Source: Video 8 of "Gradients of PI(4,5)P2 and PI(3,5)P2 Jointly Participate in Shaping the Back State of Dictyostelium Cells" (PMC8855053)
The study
The authors screened PH domain-containing proteins of Dictyostelium discoideum by microscopy, picked out one they named Teep1 (two PH domains, two LIM domains), and studied where it sits in the cell, which membrane lipids it binds and what happens when its gene is deleted.

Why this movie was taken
It is part of the functional analysis of the teep1 knockout, in a random motility assay with no chemoattractant gradient applied. Vegetative cells were left to adhere for 4 h in a culture plate in HL5 growth medium, which was replaced with fresh HL5 before filming. Left panel: wild type (WT, Ax2 strain). Right panel: teep1 knockout (teep1-). Phase contrast, no fluorescent marker. One frame every 15 s according to the movie legend (the methods say 20 s; the printed clock, 00:00 to 19:45 over 80 frames, fits 15 s), about 20 min in all. Scale bar 10 µm.

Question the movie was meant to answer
How do cells without Teep1 move compared with wild-type cells when no gradient is present?

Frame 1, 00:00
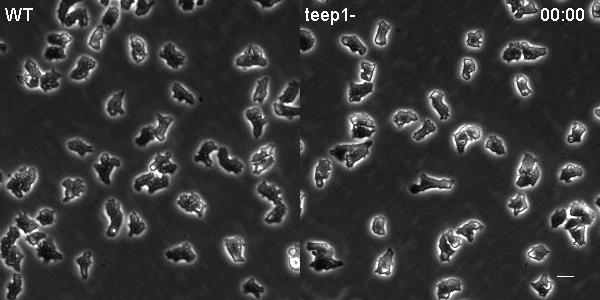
These are vegetative Dictyostelium amoebae in growth medium, crawling with no gradient to steer them, so any front they make must come from inside. In work on this species, Ras, PI3K and Rac activity at patches of the membrane drives Arp2/3-branched actin into pseudopods and macropinocytic cups, while PTEN, PI(4,5)P2 and myosin II hold down protrusion and contract the rear and sides. Vegetative cells polarise weakly, often making several competing protrusions, so they tend to turn often and travel little. Teep1 carries two PH domains, which could read membrane lipids, and two LIM domains, which often bind proteins; the knockout tests whether it shapes this front-back balance, and so speed or persistence.

At the start both strains are attached and spread, mostly 10-20 µm long, and few are rounded. Many wild-type cells have lobed, ragged outlines without one obvious front, as expected of weak polarity. The teep1- cells also bear angular corners and protrusions, so losing Teep1 does not abolish adhesion or shape change. One is drawn out to about 25 µm, with a dark, compact knob at one end, possibly a rounded-up part of the cell or a second cell. Some cells touch in both panels, which may affect their paths. A single frame cannot show which strain moves faster or straighter.

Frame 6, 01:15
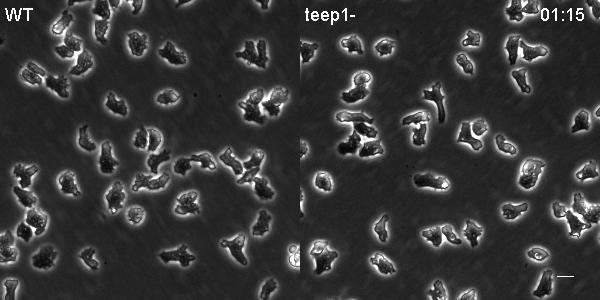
Both strains remodel their outlines within 15-30 s, yet most cells shift by less than a body length. Protrusions are therefore being made and withdrawn faster than they are turned into travel, as expected when internally generated fronts compete; cycles of Arp2/3-driven actin growth and myosin-backed retraction probably underlie this.

In the wild type, one cell near the bottom goes from a compact wedge to a forked front on a narrow tail, while another retracts its points and rounds up. A cell leaves a central cluster and meets a neighbour.

The teep1- cells also extend, retract and separate from neighbours. One draws out to about 25 µm, with a ragged, broad end and a thin stalk, probably a slowly retracting rear. The long cell noted earlier shortens and thickens as its dark knob merges into the body, favouring part of the same cell over a second cell. Losing Teep1 thus spares protrusion and contraction. Wild-type cells already leave the ground they cover somewhat faster, keeping about 60% of their footprint after a minute against 70% in teep1-, but this is a small difference over a short time.

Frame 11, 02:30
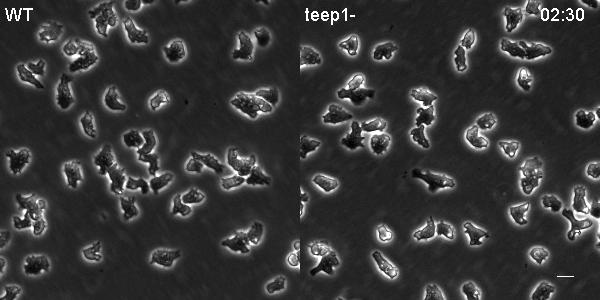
Both strains keep cycling between extension and retraction, and most cells still travel less than a body length in 75 s, but the wild-type cells now go farther for it. Isolated wild-type cells drift at about 4-5 µm/min and isolated teep1- cells at about 2 µm/min, a difference that rests on only a few cells of each.

In teep1-, the stalked cell shortens its thin stalk steadily over about a minute, then broadens and shifts several micrometres until it touches the pair beside it, making a chain of three. This supports the stalk being a slowly retracting rear; myosin II contraction plus loosening of adhesion probably drove it, and neither seems to need Teep1. Another knockout cell goes from elongated to compact.

In the wild type, the fork-fronted cell likewise pulls in its narrow tail, broadens and meets a neighbour. The cell that had rounded up respreads within 30 s, pushing out pointed protrusions without a net shift, so rounding was a reversible pause. A pair toward the upper right separates, while other cells meet: contacts form and break in both strains, and may limit free paths.

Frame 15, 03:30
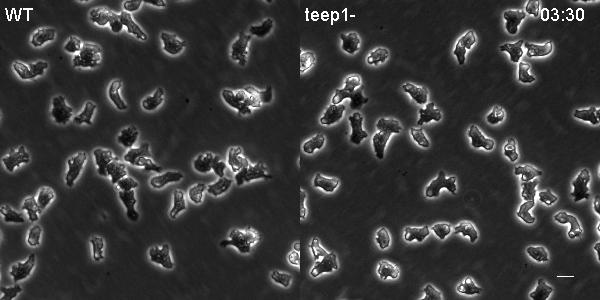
Cells in both strains are now breaking contacts as often as they make them, so touching neighbours slow them only briefly. In *teep1-*, a pair about 30 µm long pulls apart over the minute, as a nearby cell extends into the junction, and a chain of three comes loose. A large body with a thin, flattened margin gathers this in and narrows to a waist between two ragged halves. These are probably two overlapping cells separating, although division cannot be excluded. In the wild type, a tight cluster near the left edge disperses in the same way.

The drawn-out *teep1-* cell snaps in its dark, knobbed end within about 15 s, then becomes a branched arch instead of advancing on one front. Rear retraction therefore still works, while several fronts compete, probably with separate actin patches. Wild-type cells also change direction and shape, and most cells in both strains shift less than a body length. Within that limit the wild type still moves more: its cells keep about 62% of their footprint after a minute, the *teep1-* cells about 72%.

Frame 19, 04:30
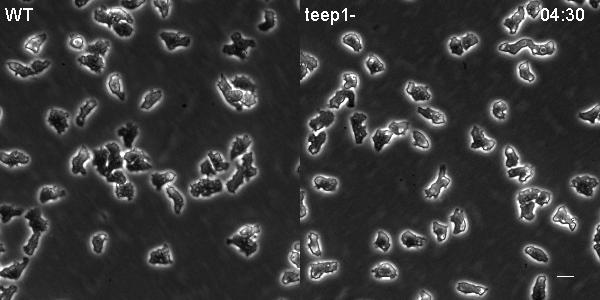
Both strains keep re-choosing their fronts, and each cell still covers little ground, the *teep1-* cells least. In *teep1-*, the branched arch resolves onto one axis over the minute: it draws in one side arm while a narrow, dark projection lengthens from the hump, leaving a broad body with a thin stalk but little net shift. A knockout cell can therefore suppress a competing front, probably by shutting down its actin patch, without turning this into sustained travel.

A wild-type cell shows the opposite, spreading from an elongated shape into a four-lobed star almost in place. Another wild-type cell in the central cluster pulls in its long, tapered tail within about 30 s, as fast as the knockout retractions seen earlier, so no contractile difference is evident.

The waisted *teep1-* body opens into two bodies of different contrast, favouring two overlapping cells over division. Contacts still turn over: two knockout cells join end to end, and wild-type cells near the left edge line up in a file, probably by chance in growth medium. In the film so far, isolated wild-type cells step about 1.1 µm every 15 s and isolated *teep1-* cells about 0.6 µm, so the knockout is slower even from one frame to the next, although only seven or eight cells per strain could be followed.

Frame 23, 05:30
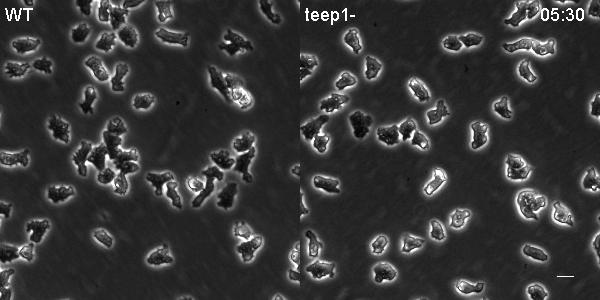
Both strains still spend much of their protrusive activity on reshaping and exchanging neighbours, with most cells ending within about a body length of where they began. In *teep1-*, the broad cell with the newly lengthened projection draws it back within about 30 s and becomes a compact rod almost in place, so settling on one axis did not start a persistent run. A rounded knockout cell flattens into an angular shape, and a bright, rounded wild-type cell respreads over a similar time. Recovery from rounding, probably through renewed actin protrusion and adhesion, therefore does not require Teep1.

Near the wild-type central cluster, a cell pulls its narrow tail free, but a cluster cell extends toward it and restores contact; gaps open elsewhere in the group. The wild-type file near the left edge loosens. In *teep1-*, one touching pair closes into a compact mass, as does the previously opened group below it, probably by overlapping rather than fusing.

Small steps add up in the wild type: one isolated cell above the central cluster has now crept about 23 µm from where it started, mostly in one direction. Isolated wild-type cells move about 3.5 µm/min in this minute and isolated *teep1-* cells about 1.3 µm/min, so the knockout is slower, not immobile.

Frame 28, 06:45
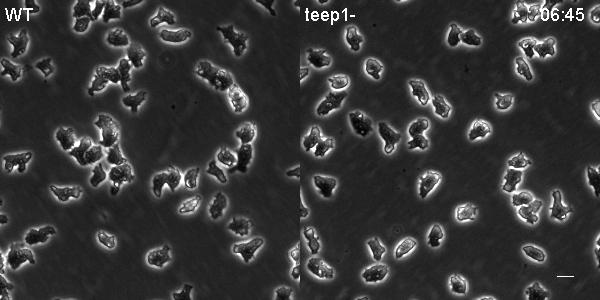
Cells in both strains are sliding off one another, turning stacked groups back into side-by-side neighbours with only short displacements. In *teep1-*, the two compact masses low in the field open into four distinguishable bodies, confirming that they had overlapped rather than fused. In the wild type, a long body near the bright, rounded cell separates into a small dark cell and a paler, elongated one within about 30 s. These are probably two overlapping cells, since no rounding for mitosis preceded it. The paler cell then shortens into a compact oval.

Retraction continues without Teep1: an elongated knockout cell in an end-to-end pair holds its length for about 30 s, then draws its free end in by nearly 10 µm over the next 30-45 s, consistent with adhesion release plus myosin II contraction. Elsewhere, a knockout cell leaves a row of three with a tapered end, while three wild-type cells gather above the central cluster. With many wild-type cells in contact, the difference between strains narrows: the few isolated cells move at about 1.8 µm/min in the wild type and 1.3 µm/min in *teep1-*, and wild-type footprints still turn over slightly faster.

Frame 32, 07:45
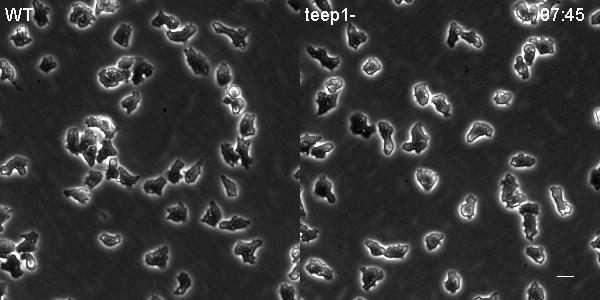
Wild-type cells are now unstacking around the central open area, so much of their movement goes into sliding off neighbours. Three composite bodies resolve into pairs within the minute: the arched one below the gap, one at the lower edge of the central cluster, and one at the upper right of the gap. None rounds up first, so overlapping cells remain likelier than division. In the gathered group above the cluster, a dark cell shifts about 10 µm to press against its neighbours, while the rod-like cell there draws in its narrow end. Near the left edge, another cell trails a thin tail, probably a rear still stuck to the substrate.

In *teep1-*, two cells meet end to end, and the chain of four regroups as its top cell detaches and the rest overlap. A wedge-shaped knockout cell stretches into a dumbbell, and another spreads into a broad crescent almost in place. Protrusion thus continues without Teep1. Across each field the wild-type cells again vacate more ground, keeping about 58% of their footprint after a minute against 71% in *teep1-*, but the few isolated cells show no wild-type lead in this minute, so the extra turnover here comes largely from cells in groups.

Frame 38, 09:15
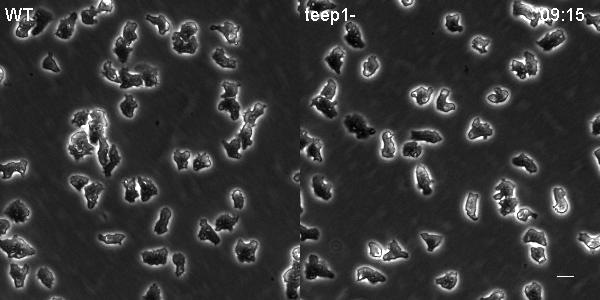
Cells in both strains keep swapping neighbours, but the moves that carry one cell to the next are still only about a body length. The wild-type cells rimming the open area show this well: one breaks from the lower arc and joins the cell beside it, leaving two separated pairs, while another slides about 10 µm to a pair above. In the gathered group, one cell extends upward and docks onto a neighbour within about a minute, and another spreads into a broad, thin, paler margin, probably by actin-driven flattening. The bright, rounded cell on the gap's right flattens only in the last 30 s or so.

In *teep1-*, the chain of four breaks into two groups, and two other contacts open. A lobed body near the centre resolves into a rod and a compact cell without rounding first, so overlapping cells are again likelier than division. The broad crescent draws into a lobed shape in place. Release and respreading thus work without Teep1, but travel is reduced again: isolated *teep1-* cells move about 1.3 µm/min and isolated wild-type cells about 3 µm/min.

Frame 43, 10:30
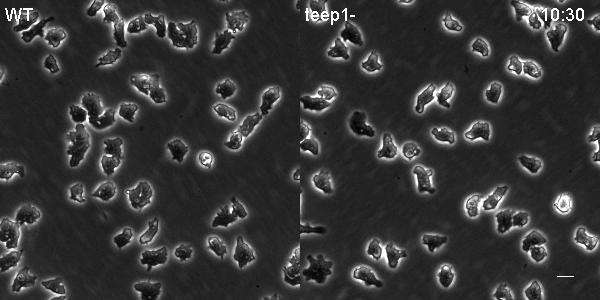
One cell in each strain now withdraws from its spread state. A wild-type cell in the central pair and an oval *teep1-* cell far to the right round up over 30-60 s, each becoming a compact, phase-bright body, so the cell is probably thicker and less spread. Reduced protrusion with cortical contraction would explain this, and Teep1 is evidently not needed for it. Both could be pausing, as earlier cells did, or entering mitosis; respreading or cleavage would decide.

Elsewhere, neighbours keep exchanging. In *teep1-*, the upper cell of a clump extends away, detaches and reaches the adjacent rod-shaped cell within about a minute, and another rod shortens while moving about 10 µm off its partner. A dark knockout cell near the left edge forms a many-lobed star almost in place, showing competing fronts. In the wild type, the top cell of an arc moves about 10 µm, stretching the group into a file, while a pair below the cluster overlaps. The wild type still gives up its ground faster: after a minute its cells keep about 61% of their footprint and the *teep1-* cells about 74%.

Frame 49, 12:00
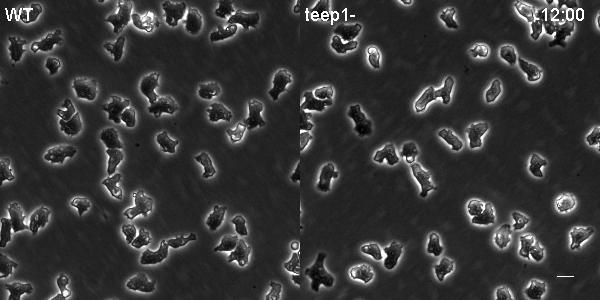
The wild-type rounded cell now recovers: within 30 s it pushes out one pointed protrusion, then its bright body flattens into it and becomes a curved, darker rod by 12:00 without cleaving. Its rounding was therefore a pause, not mitosis, and renewed actin-driven protrusion with re-adhesion probably ended it. The rounded *teep1-* cell instead stays circular, only slightly broader and less bright, and shows no furrow. It may be a longer pause or mitosis; one cell per strain cannot separate the genotypes.

Around them, wild-type cells disperse. The diagonal file releases its upper cell, which shortens once free, and the remaining body opens into two. The long body left of centre also resolves into separate cells, again without rounding first.

In *teep1-*, the many-lobed star drops several lobes and keeps a few longer arms, so competing fronts can be thinned out without Teep1, yet the cell hardly moves. A knockout pair low in the field splits, and a rod-shaped cell extends to touch its upper neighbour. The gap in travel widens: *teep1-* cells keep about 77% of their footprint after a minute, wild-type cells only about 59%.

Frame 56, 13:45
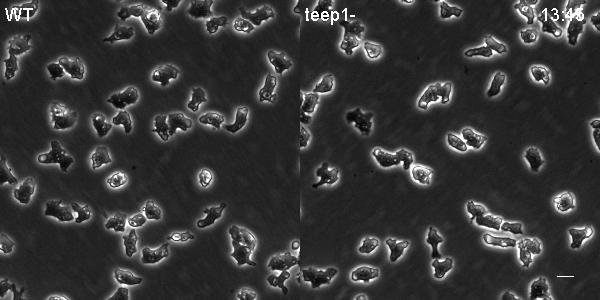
Cells in both strains are rounding up and respreading without dividing, and withdrawing long processes quickly. A *teep1-* cell in the upper left of its field becomes a very bright ball by 13:00, then flattens and darkens over the next 30-45 s, so reversible rounding, probably a cortical contraction with temporary loss of adhesion, does not need Teep1. In the wild type, the curved rod, probably the cell that had just recovered, rounds again by 13:00, and the lowest cell of the central file also brightens and compacts. The earlier rounded *teep1-* cell has a slightly angular outline but no furrow, so its fate is still open.

The *teep1-* many-lobed star narrows one arm to a thin spike, then pulls it in within about 15 s; another knockout cell draws its tail thin and retracts it by 13:00, consistent with intact myosin II contraction.

A wild-type cell turns from an oval into a multi-lobed star in place, while the central file disperses. Wild-type cells as a whole now keep only about half of their footprint from one minute to the next, against nearly 80% in *teep1-*. The knockout cells thus contract and reshape readily but move on much less.

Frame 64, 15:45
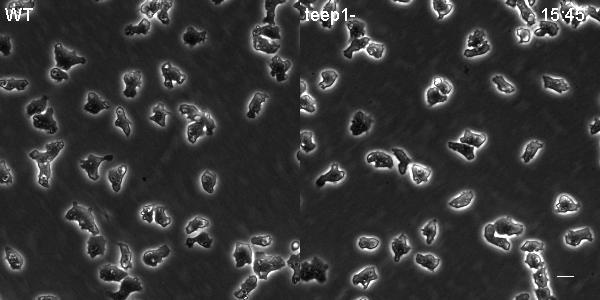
Wild-type cells keep turning more of their protrusive activity into travel. One below the central-left group moves roughly 20 µm in a fairly steady direction over two minutes, and others shift 10-15 µm. Many *teep1-* cells change outline but end within a few micrometres of their start. Motility is reduced, not lost: the uppermost chain cell detaches and moves about 8 µm, and an elongated, isolated knockout cell travels about 11 µm along its own axis. This is the same contrast as in earlier minutes, now plain by eye. Faster steps, longer-lived fronts or weaker adhesion in the wild type could each explain it.

The long-rounded *teep1-* cell becomes angular, then pushes out one protrusion and turns triangular, without a furrow, so it too was pausing rather than dividing. Two rounded wild-type cells likewise flatten, one by extending a pointed protrusion after 15:00.

The *teep1-* star stretches into one long body after its spike is gone, but by 15:45 it has broadened again into a ragged mass, so no front has won and it hardly moves. A smaller knockout cell near the left edge pulls in a thin process by 14:00, compacts, then draws out on a new axis, also almost in place.

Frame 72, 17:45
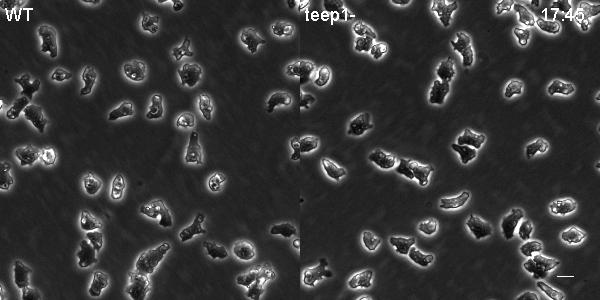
The wild-type cells again carry more protrusion through into displacement, moving at roughly 4 µm/min where isolated against under 2 µm/min in *teep1-*. Several free cells shift 10-15 µm: the large pointed cell near the upper left draws in its corners and advances on a broad front, and another climbs about 15 µm in a fairly steady direction, probably with one actin-rich front outlasting its rivals. The central wild-type trio breaks up as its lower cell stretches away and comes free.

Most isolated *teep1-* cells reshape but end within about 5 µm of their start. The former star barely moves while it grows fresh dark arms, and the tapered cell near the left edge shortens by 16:30, then elongates on a different axis almost in place. Mobility is not lost: the horseshoe-shaped group opens into three bodies, one leaving by about 10 µm, and a stacked group reaches a pair that is itself separating. Weaker protrusive drive or front persistence would fit, but stronger adhesion could also hold cells in place, and the outlines alone cannot tell these apart.

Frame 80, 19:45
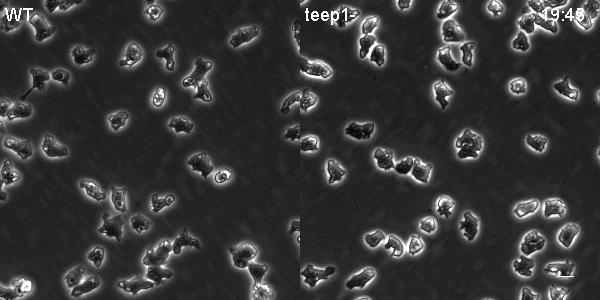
Over these last two minutes the wild-type cells again convert more protrusion into travel. One cell climbs about 15 µm on a nearly straight path, another leaves its stack by about 12 µm while spreading into a lobed star, and the tapered cell pulls in its tail by 18:30, then creeps about 5 µm farther until it touches a rounded neighbour. A thin trailing tail near the left edge shows that adhesion can still hold a rear back.

Most isolated *teep1-* cells reshape within about 5 µm of their start. The curved rod compacts and brightens while shifting only about 6 µm, the chain of three loosens without dispersing, and the star grows distinct arms again. One stacked cell does come free and moves about 10 µm, so locomotion is retained.

Over the whole film, Teep1 loss spares protrusion, retraction and attachment but about halves the travel of isolated cells, to 1.8 µm/min from 4.0 µm/min. Because the steps are already halved at 15 s, and the paths straighten or bend with time in much the same way in both strains, the main loss appears to be speed rather than persistence. One field per strain cannot say whether weaker drive or stronger adhesion causes it.

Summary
Vegetative *Dictyostelium* amoebae crawl here with no gradient, so each cell must generate its own front. In other work on this species, Ras and PI3K activity builds a PIP3-rich front, while PTEN and PI(4,5)P2 mark the rear and the two lipid states exclude each other (PMC6203803). Arp2/3-branched actin drives the protrusions and myosin II pulls in the rear. Travel depends on one front outlasting its rivals.

Throughout the film, cells of both strains extended, retracted and re-chose fronts within 15-60 s. Both withdrew tails, often within 15-30 s, and neighbours repeatedly touched, overlapped and separated, with wild-type cells rimming an open area at 07:45. Cells of both strains also rounded up and respread without visible cleavage. *teep1-* cells formed branched and star shapes, but could thin out competing arms.

The wild-type cells travelled about twice as far. Isolated wild-type cells moved on average 4.0 µm in a minute and isolated *teep1-* cells 1.8 µm, both before and after 13:45. Across each whole field, wild-type cells kept about 60% of their footprint after a minute and *teep1-* cells about 76%. Some knockout cells still moved 10-20 µm over several minutes.

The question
The movie shows that cells without Teep1 still adhere, protrude, retract, change axis and crawl, but at about half the wild-type speed. The difference is present from the first minutes, although it is hard to see by eye until late because most cells move less than a body length between notes; it was smallest around 06:45 and 07:45, when isolated cells moved at similar rates. The steps are already halved at 15 s (1.1 against 0.6 µm), while displacement grows with time in a similar way in both strains, so lower speed explains more of it than shorter persistence. Weaker protrusive drive or stronger adhesion could each cause this. The figures come from 27 track segments per strain in one field each, only from cells out of contact, so replicates and longer tracks are needed for a firm value.

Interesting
First, *teep1-* cells kept changing shape almost as much as wild-type cells while moving half as far. A many-lobed *teep1-* star seen at 10:30 stretched into one body by about 14:15, was ragged again by 15:45 and had new arms by 19:00, staying within about 5 µm, though the field edge cuts part of it. Making protrusions may therefore be separable from moving the cell body. Confidence is moderate for the population and low for the star, since wild-type cells also form stars; Ras or PI(3,4,5)P3 reporters plus adhesion imaging could show whether fronts fail or the cell is held down.

Second, cells of both strains rounded up and respread without cleaving, as one wild-type cell did by 12:00 before rounding again by 13:00. This could be a resting state of low actin protrusion and high cortical tension. The reversibility is fairly certain, the cause is not; imaging F-actin, myosin II and cell-substrate contact would test it.

Third, cells of both strains overlapped and later separated. Contact may limit or redirect fronts. The overlap is likely, guidance is a guess; comparing turning before and after contact at different densities, with mixed-label cells, would test it.

